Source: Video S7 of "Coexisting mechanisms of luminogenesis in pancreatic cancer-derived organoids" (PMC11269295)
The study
The authors grow branched organoids in collagen I gels from primary mouse pancreatic ductal adenocarcinoma cells (Ptf1a-Cre/+; Kras-G12D/+) and use live imaging, staining and drugs to study how the solid branches become hollow.

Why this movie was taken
It follows an organoid after the lumen formation phase (about day 14 to 17 of culture), to look at cell death in the epithelium at this stage. No drug treatment is mentioned. Magenta is F-actin (SiR-actin); green is caspase-3/7 activity (NucView 530 reporter), a sign of apoptosis. Single panel; each frame is a summed projection of confocal slices, so depth is collapsed. One image every 25 min, for 59 h 35 min; clock in hh:mm:ss. Scale bar 100 µm.

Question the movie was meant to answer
Where and when does caspase activity appear relative to the organoid, and what happens to the actin signal and position of the cells concerned?

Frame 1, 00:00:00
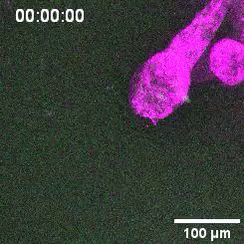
These mouse pancreatic cancer cells, driven by oncogenic Kras, have built a branched epithelium in collagen I: a stalk ending in a swollen bulb about 90 µm across, with a second rounded part of the organoid, or a neighbour, alongside. In such epithelia, cortical actin and junctions hold the cells in a sheet and line the apical face, while the basal side grips the collagen. By this stage the once solid branches should have hollowed out. The dimmer F-actin inside the bulb, ringed by a stronger rim, fits a lumen, although the summed projection cannot prove one.

Dying cells can be shed into a lumen, extruded basally into the matrix, or broken up in place. Executioner caspases cleave the NucView substrate and free a dye that binds DNA, so its signal marks cells already committed to apoptosis, and SiR-actin shows what becomes of their cytoskeleton.

At the start the epithelium is almost entirely alive: caspase activity is limited to a speck on the bulb's outer flank, possibly a dying cell or debris at the basal surface, and a doubtful weak spot within the bulb. Short actin-rich spikes at the tip reach into the collagen, probably protrusions of cells probing or pulling on the matrix.

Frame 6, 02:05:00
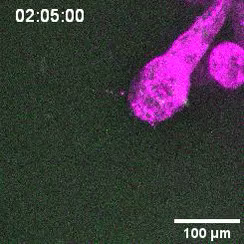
The epithelium stays intact and almost free of new death over these two hours, so caspase activation is rare and slow to spread at this stage. The caspase-positive speck stays on the bulb's outer flank without growing or moving away, as expected of a dead cell or fragment held at the basal surface. The weak spot inside the bulb also persists, so it is more credible than I first suggested, but depth is collapsed and it could lie in the wall or in a lumen.

Inside the bulb, the actin-poor areas resolve into patches separated by actin-rich strands. These may be small lumens divided by cells, or simply cell bodies outlined by cortical actin. The tip protrusions shorten while the bulb keeps its form, fitting cells that probe the collagen and let go. Late on, small actin-positive dots appear in the matrix beside the opposite flank. They are probably fragments or pieces of a thin protrusion; no cell is seen leaving the epithelium.

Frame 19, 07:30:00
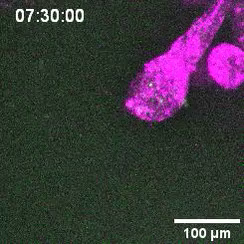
A cell inside the bulb has now probably entered apoptosis. A caspase signal absent at 02:05 appears as a faint patch around 03:45, is clear by 05:00, and then tightens into a point about 4 µm wide that holds its place to 07:30. Because the freed dye binds DNA, this shrinkage fits a nucleus condensing after executioner caspases fire. The point lies within the actin-poor interior, where it could be a cell shed into a lumen or one dying in the wall; no extrusion is seen. The older inner spot and the flank speck persist, so dead material is not quickly cleared.

F-actin falls across much of the bulb's interior while the bulb barely changes size, as if cells were thinning or rearranging around a lumen. Meanwhile cells at one distal corner gather actin and push out a blunt bulge, probably by local contraction or protrusion. A pale patch beside it may be further caspase activity, but overlap with dense actin makes this uncertain.

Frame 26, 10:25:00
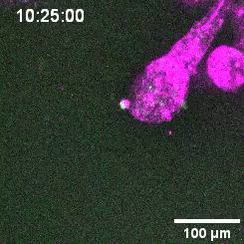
A cell, or a small piece of the epithelium, is leaving the bulb on its basal side and turning caspase-positive as it goes. The actin-rich bulge at the distal corner, which I had put down to contraction or protrusion, now looks like an early stage of this exit. It rounds up and pushes outward over about two hours, then between 10:00 and 10:25 becomes a compact body about 15 µm across, barely touching the bulb. Caspase signal lights its outward half while F-actin remains on the side facing the bulb.

Rounding thus precedes detectable caspase activity. The cell may have lost adhesion first and then died by anoikis, or reporter lag and dense actin may have hidden earlier activation. The wall behind it shows no obvious gap, so neighbours probably sealed the site.

By 09:10 cells at the opposite distal corner form a second actin-rich bulge, still caspase-negative. The inner spot and flank speck persist.

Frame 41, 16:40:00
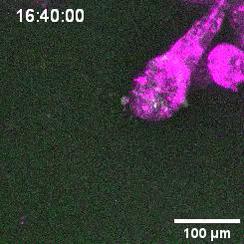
The expelled cell is completing its death outside the epithelium, while apoptosis spreads inside the bulb. The expelled body loses more than half of its F-actin between 10:25 and 14:35, most of it within the first hour after it leaves, and its caspase signal halves over the same time, leaving a fading remnant beside the distal corner. Disassembly of its actin cortex fits late apoptosis, when caspases and other enzymes dismantle the cytoskeleton. The remnant stays put, so the collagen probably traps it and neighbours do not quickly engulf it.

Within the bulb, the earlier caspase point fades by about 13:20, but new points appear nearer the tip from 11:40 and form a brighter cluster by 16:40. Weaker points also show along the bulb's edge toward the stalk from about 13:20. Several nuclei, or fragments of a few, may be involved; whether they lie in a lumen or in the wall remains unresolved. The cells around them show increasingly clumped F-actin, suggesting rounding or rearrangement, yet the bulb keeps its size.

The second bulge flattens by 16:40 without becoming caspase-positive, so an actin-rich bulge does not always lead to expulsion. The flank speck persists.

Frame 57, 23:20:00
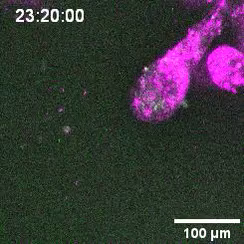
Cells on the bulb's flank away from the neighbour are now dying, and one shows the sequence clearly. It rounds into an actin-rich bead at the wall's edge by about 18:00, turns caspase-positive between 20:00 and 20:25, then shrinks to a bright point with little F-actin by 23:20. Rounding again precedes detectable caspase activity, here by about two hours, as in the earlier expulsion, though reporter lag could still contribute. A larger actin-rich cell just distal gains weaker caspase signal at the same moment, draws out into a streak, and is only faint speckles by 23:20. The inner cluster spreads into weaker points, fitting nuclear fragmentation.

The corpse expelled at the distal corner, in place for eleven hours, separates after 21:15 and lies nearly 100 µm away by 23:20, while the caspase-positive speck facing the neighbour stays put. I was too quick to say collagen traps such remains. The corpse can be followed through every frame, in steps of about 15 µm and then 30 µm. Passive drift through fluid or loosened matrix is likely for a dead body, although transport by an unlabelled cell cannot be excluded. The bulb keeps its shape, so surviving cells still hold the wall together.

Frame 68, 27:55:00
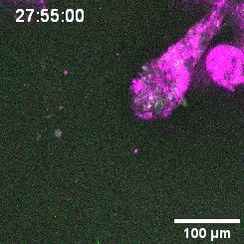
Apoptosis continues in waves inside the bulb. The caspase-positive cluster near the tip brightens to several points around 25:50–26:15, overlapping clumped F-actin, then breaks into weaker speckles by 27:55. This fits nuclei condensing and fragmenting, but the wall and a lumen still cannot be told apart. A new point appears at the bulb–stalk junction by 25:50 and weakens to a faint streak, probably a brief caspase activation away from the tip.

From about 26:15, cells on the distal flank form another actin-rich, caspase-negative bulge. It may precede expulsion, though an earlier bulge flattened instead. By 27:05 a small actin-positive body lies just off the tip and begins to move away, so the tip is probably shedding fragments too. The tip's outline grows more notched and F-actin in the stalk patchier, perhaps because cells there are rounding or loosening from one another.

The speck facing the neighbour stays put, and the flank point fades. The drifting corpse moves a last 13 µm or so by 23:45, then stops about 110 µm from the corner it left and holds that place, which suits passive drift until matrix catches it.

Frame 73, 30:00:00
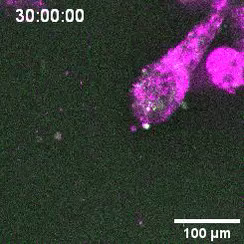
Two bodies leave the bulb's tip on the basal side, with different caspase histories. An actin-rich bead emerges at the tip from 28:20 and stands apart by 29:10; about 9 µm wide and still caspase-negative at 30:00, it could be a small living cell, a bleb or a fragment. Behind it a second actin-rich spot gathers in the wall at 29:10, is strongly caspase-positive by 29:35, and protrudes almost wholly outside by 30:00, its F-actin still present. Here activation is detected before exit is complete, so death may drive this expulsion rather than follow loss of adhesion. Neighbours probably help squeeze it out, as in other epithelia; no gap is seen.

The distal-flank bulge loses prominence, and a small actin-positive body beside it from 28:20 moves off into the matrix, so part of the bulge may have been shed. Inside, a caspase point near the tip sharpens as others persist, while the neighbour stays caspase-free.

The small actin-positive body seen off the tip travels about 105 µm, while the lodged corpse, itself more than 100 µm away, does not move. Uniform flow therefore cannot explain it unless the corpse is held by matrix; local fluid paths or active migration could.

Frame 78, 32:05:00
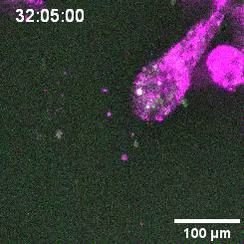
The bulb is shedding material basally from several places, and most of it lacks detectable caspase activity. The dying cell expelled at the tip is fully clear of the wall by 30:50. Its F-actin fades, then its caspase signal dims to a faint remnant by 32:05, consistent with cytoskeletal and nuclear breakdown, though it may also be leaving the imaged depth. The actin-rich bead travels beside it, about 45 µm versus 30 µm for the corpse. Because a dead cell cannot crawl, their shared early path favours passive drift, but the bead pulls ahead last, so it may still be alive.

From 31:15, two small actin-positive bodies appear at the distal flank and are 35–45 µm away by 32:05; their size suggests blebs or fragments rather than whole cells.

Inside that same flank, a cell becomes strongly caspase-positive between 31:15 and 31:40, with F-actin still overlapping it, then looks more compact. The tip cluster persists, and a caspase-negative actin bead forms at the tip. The remnant facing the neighbour stays put.

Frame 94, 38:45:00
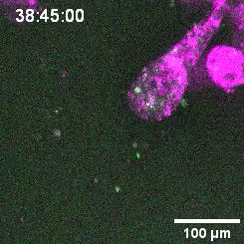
Cells shed from the bulb die after leaving it. The bead that left the tip hours ago is still actin-rich without strong caspase signal at 32:30; by 32:55, about 15 µm farther along the same path, it is strongly caspase-positive and losing F-actin, and it lodges by 33:45. A second bead stands clear of the tip at 35:25, stays caspase-negative to 36:15, and at 36:40 is a small caspase-positive point about 30 µm beyond its first position, lodging by about 37:30. Activation thus becomes detectable roughly one to four hours after detachment, as expected in anoikis, although death begun before exit could look similar. Because the reporter dye binds DNA, these beads were probably cells or nucleus-bearing pieces, not blebs. The actin-positive body that passes nearby at 32:30–33:45 is a separate one from the distal flank.

The caspase-positive cell in the distal flank follows another route. It keeps overlapping F-actin until about 36:15, loses much of it from 36:40, and remains inside as the bulb's outline there moves outward by several micrometres. Apoptosis therefore does not always bring prompt basal expulsion. The tip cluster flares around 34:10, then breaks into speckles.

Stalk F-actin becomes patchier. In the caspase-free neighbour, small actin-poor patches become one rounded area about 15 µm wide, possibly a small lumen or vacuole.

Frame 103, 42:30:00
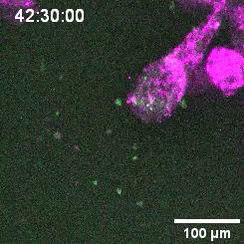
The dying cell in the distal flank is finally expelled, more than nine hours after its caspases fired. Its caspase-positive remnant reaches the wall's edge by 40:50 and protrudes outside by 41:15; the same body, probably, stands about 15 µm clear at 42:30. Having already lost most of its F-actin, the corpse was probably pushed out by contracting neighbours or tissue pressure, and the flank shows no obvious gap behind it. Beside this exit, another cell rounds into an actin-rich bead that overlaps caspase signal from 41:40, either because it is dying too or because the corpse lies over it.

In the matrix, a nearly stationary body grows brighter in F-actin from 38:45 to 40:25, then turns caspase-positive by 40:50, its signal more than tripling between two frames; its F-actin declines afterwards. This again fits death after detachment, though its origin was not seen. A second caspase-positive body shows up farther out at 40:50 and dims in place by 42:30. No approach is visible, so it may have moved in from another depth. The inner tip cluster persists, so not all dying material leaves.

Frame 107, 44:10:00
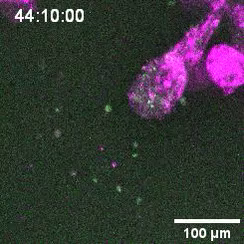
The bulb's distal flank continues to come apart, now releasing small actin-positive bodies ahead of the corpse's slower drift. The actin-rich bead beside the last exit loses its brightness as a small bead appears at the wall by 42:55. Two bodies about 5–8 µm wide are then seen heading away through the matrix, most likely shed one after the other from this corner. They cover 15–50 µm per frame and show little caspase signal, so they are probably blebs or fragments of the rounded cell, though small whole cells remain possible. The expelled corpse moves only about 20 µm, mostly after 43:20, while older remnants stay fixed, as if lodged in collagen.

Inside the bulb, F-actin condenses by 43:20 into a round, caspase-negative body about 10 µm wide that persists. It may be a cell rounding before death, as others did, or for mitosis. More caspase points appear toward the stalk on the dying flank by 44:10, so death probably extends beyond the persistent tip cluster.

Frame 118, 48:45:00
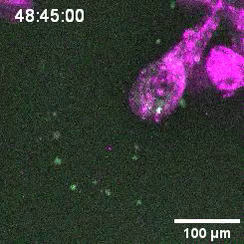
Dead cells are still being cleared into the matrix while death continues inside the bulb. The expelled corpse leaves its place beside the distal flank after 44:10, is caught about 40 µm along at 44:35, and lies about 100 µm away by 45:00, then barely moves, so passive transport comes in bursts between lodgings. Another matrix body, pale at 44:10, is strongly caspase-positive with bright F-actin by 44:35, then stays put while its F-actin fades faster than its caspase signal. It probably died after detaching, unless it rose into the imaged depth. An actin-positive body lodges by 45:50 and loses F-actin with little clear caspase signal, so it is probably a fragment.

Inside the bulb, the rounded cell turns strongly caspase-positive at 44:35, loses its compact form over the next two frames and is gone by 45:50 without a visible exit, so its rounding led to death rather than mitosis. Nearby, an actin-poor area about 15 µm wide becomes clearer from 46:40, possibly a small cavity, though projection cannot show whether the death opened it. Toward the stalk the caspase points fade, so death there did not build up. At the tip, actin-rich beads gather and persist, and a strong caspase point appears beside one after 47:55.

On the stalk, cells form a rounded, caspase-negative bulge. The neighbour keeps its actin-poor area without caspase activity.

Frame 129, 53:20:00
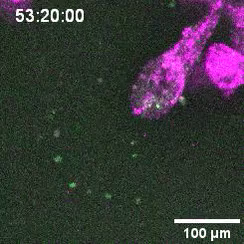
A cell at the bulb's tip is completing apoptosis in place while another rounds up nearby. The strong caspase point overlaps dense F-actin until about 50:50, then remains as a small caspase-rich point with less actin by 52:30–53:20. This fits cytoskeletal breakdown around a condensed nucleus, with no expulsion yet. At the distal corner away from the neighbour, F-actin gathers from about 51:40 into a compact, caspase-negative bead by 53:20. It may be a cell about to leave, though an earlier bulge here flattened. The tip bead is lost around 50:25 as small actin-positive bodies appear in the matrix, so part of it was probably shed.

A faint caspase-positive body from beside the stalk probably passes the bulb, pausing at its flank between 50:50 and 52:30, then moving about 60 µm by 53:20. This fits drift in bursts, and means some remains I linked to this bulb may have come from elsewhere.

The stalk bulge stays attached and caspase-negative, with a dimmer centre, and the neighbour remains caspase-free.

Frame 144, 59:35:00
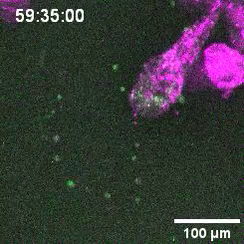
Apoptosis broadens across the distal part of the bulb, where the single strong caspase point gives way to several points by 54:10–55:25, then to a brighter cluster and scattered speckles by 58:20–59:35. This suggests several dying or fragmenting cells, and the overlapping F-actin thins there while staying dense toward the stalk. The bulb is now some 15–20% narrower than at the start, as expected if cells are lost faster than they are replaced, but survivors still hold a closed outline.

Remains keep leaving. A caspase-positive body stands just off the distal flank at 53:45 and drifts about 110 µm by 56:40 before lodging. A paler body leaves the tip by 57:05 and is about 85 µm away at 59:35, and another separates from the flank after 58:20. One more appears beside the flank at 56:40 and stays there. Remains can drift along the bulb from elsewhere, so some of the flank bodies may only have passed it.

The distal-corner bead dims after 54:10 without clear caspase activity, and small actin-positive dots lie just outside by 59:35, so it probably shed fragments. On the neighbour-facing flank a small caspase-negative bead appears at 53:45, shifts toward the tip by 55:00 and fades late.

The stalk bulge flattens and pales, with possible weak caspase signal. The neighbour stays caspase-free, and its actin-poor area narrows to a slit, which weakens the case for a growing lumen. Shedding into a lumen remains unproven.

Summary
Kras-driven pancreatic cancer cells form a stalk and bulb whose cortical actin and junctions hold the wall together while individual cells die and are removed. At 00:00 the bulb is almost free of caspase activity. A point appears inside it by about 03:45, and at 10:00–10:25 the first cell leaves basally, turning caspase-positive as it exits. From 11:40 death recurs in the distal bulb, with flares near 16:40, 26:00 and 34:10 and a broad cluster by 59:35. Basal shedding continues, including a tip cell at 29:35–30:50 and a flank corpse at 40:50–42:30. Small actin-rich, caspase-negative beads also leave, and at least two turn caspase-positive in the matrix. Caspase-positive bodies outside the bulb rise from two or so at 16:40 to about ten at 44:10 and twelve near the end; many stay lodged for hours. Distal F-actin thins and the bulb narrows by 15–20%, yet its outline stays closed, so survivors probably seal exit sites. The neighbour shows no clear caspase activity.

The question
The movie answers this partly. Caspase activity arises repeatedly in the distal bulb, from about 03:45 to the end, and in bodies outside it. Frames at 10:25, 30:00 and 42:30 show basal exit into the matrix; 44:10 and 59:35 show many caspase-positive remains there, though not all can be traced to this bulb. Rounding and actin enrichment often precede detectable caspase activity, and F-actin is then lost, as at 10:25–14:35 and 18:00–23:20. The order of death and exit varies. Caspases fire before exit at 29:35 and in the flank cell, which turns positive at 31:40 and leaves more than nine hours later. They become detectable after detachment in two tracked tip beads, at 32:55 and 36:40. The rounded cell at 43:20 dies by 44:35 with no exit seen. The summed projection cannot show whether inner dying cells lie in a lumen or the wall.

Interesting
1. Death is local: F-actin signal falls by roughly half in the distal bulb and by about a quarter in the stalk, and caspase points gather distally, while the neighbour stays caspase-free and does not dim. This could reflect local crowding, stretch or loss of matrix contact; bleaching alone would not be so local. I am confident of the difference within this movie, but it is one organoid, and the neighbour's saturated actin could hide weak caspase signal or some dimming. Test: count deaths by region in 3D, with nuclear, tension and collagen markers.

2. Shed bodies move tens of micrometres in bursts, then lodge, sometimes while others stay still. Two corpses, expelled at 10:25 and 41:15, can be followed through such moves of about 100 µm. Channels or loosened collagen could guide passive drift, although some actin-positive bodies may crawl. Movement is clear; mechanism is uncertain. Test: faster 3D imaging with collagen reflectance, tracer beads, membrane and viability dyes, and protease inhibition.

3. Some caspase-negative, actin-rich beads leave basally and turn caspase-positive one to four hours later, which fits anoikis of cells shed alive. In other work oncogenic K-Ras shifts extrusion basally, and HPAF II pancreatic cancer cells can survive it (PMC4337653); here the beads followed longest died. Confidence is fairly high for the order of detachment and detectable caspase activity, low for its cause, and many smaller beads are probably fragments. Test: label nuclei and membranes, track beads individually, and block caspases or ROCK.

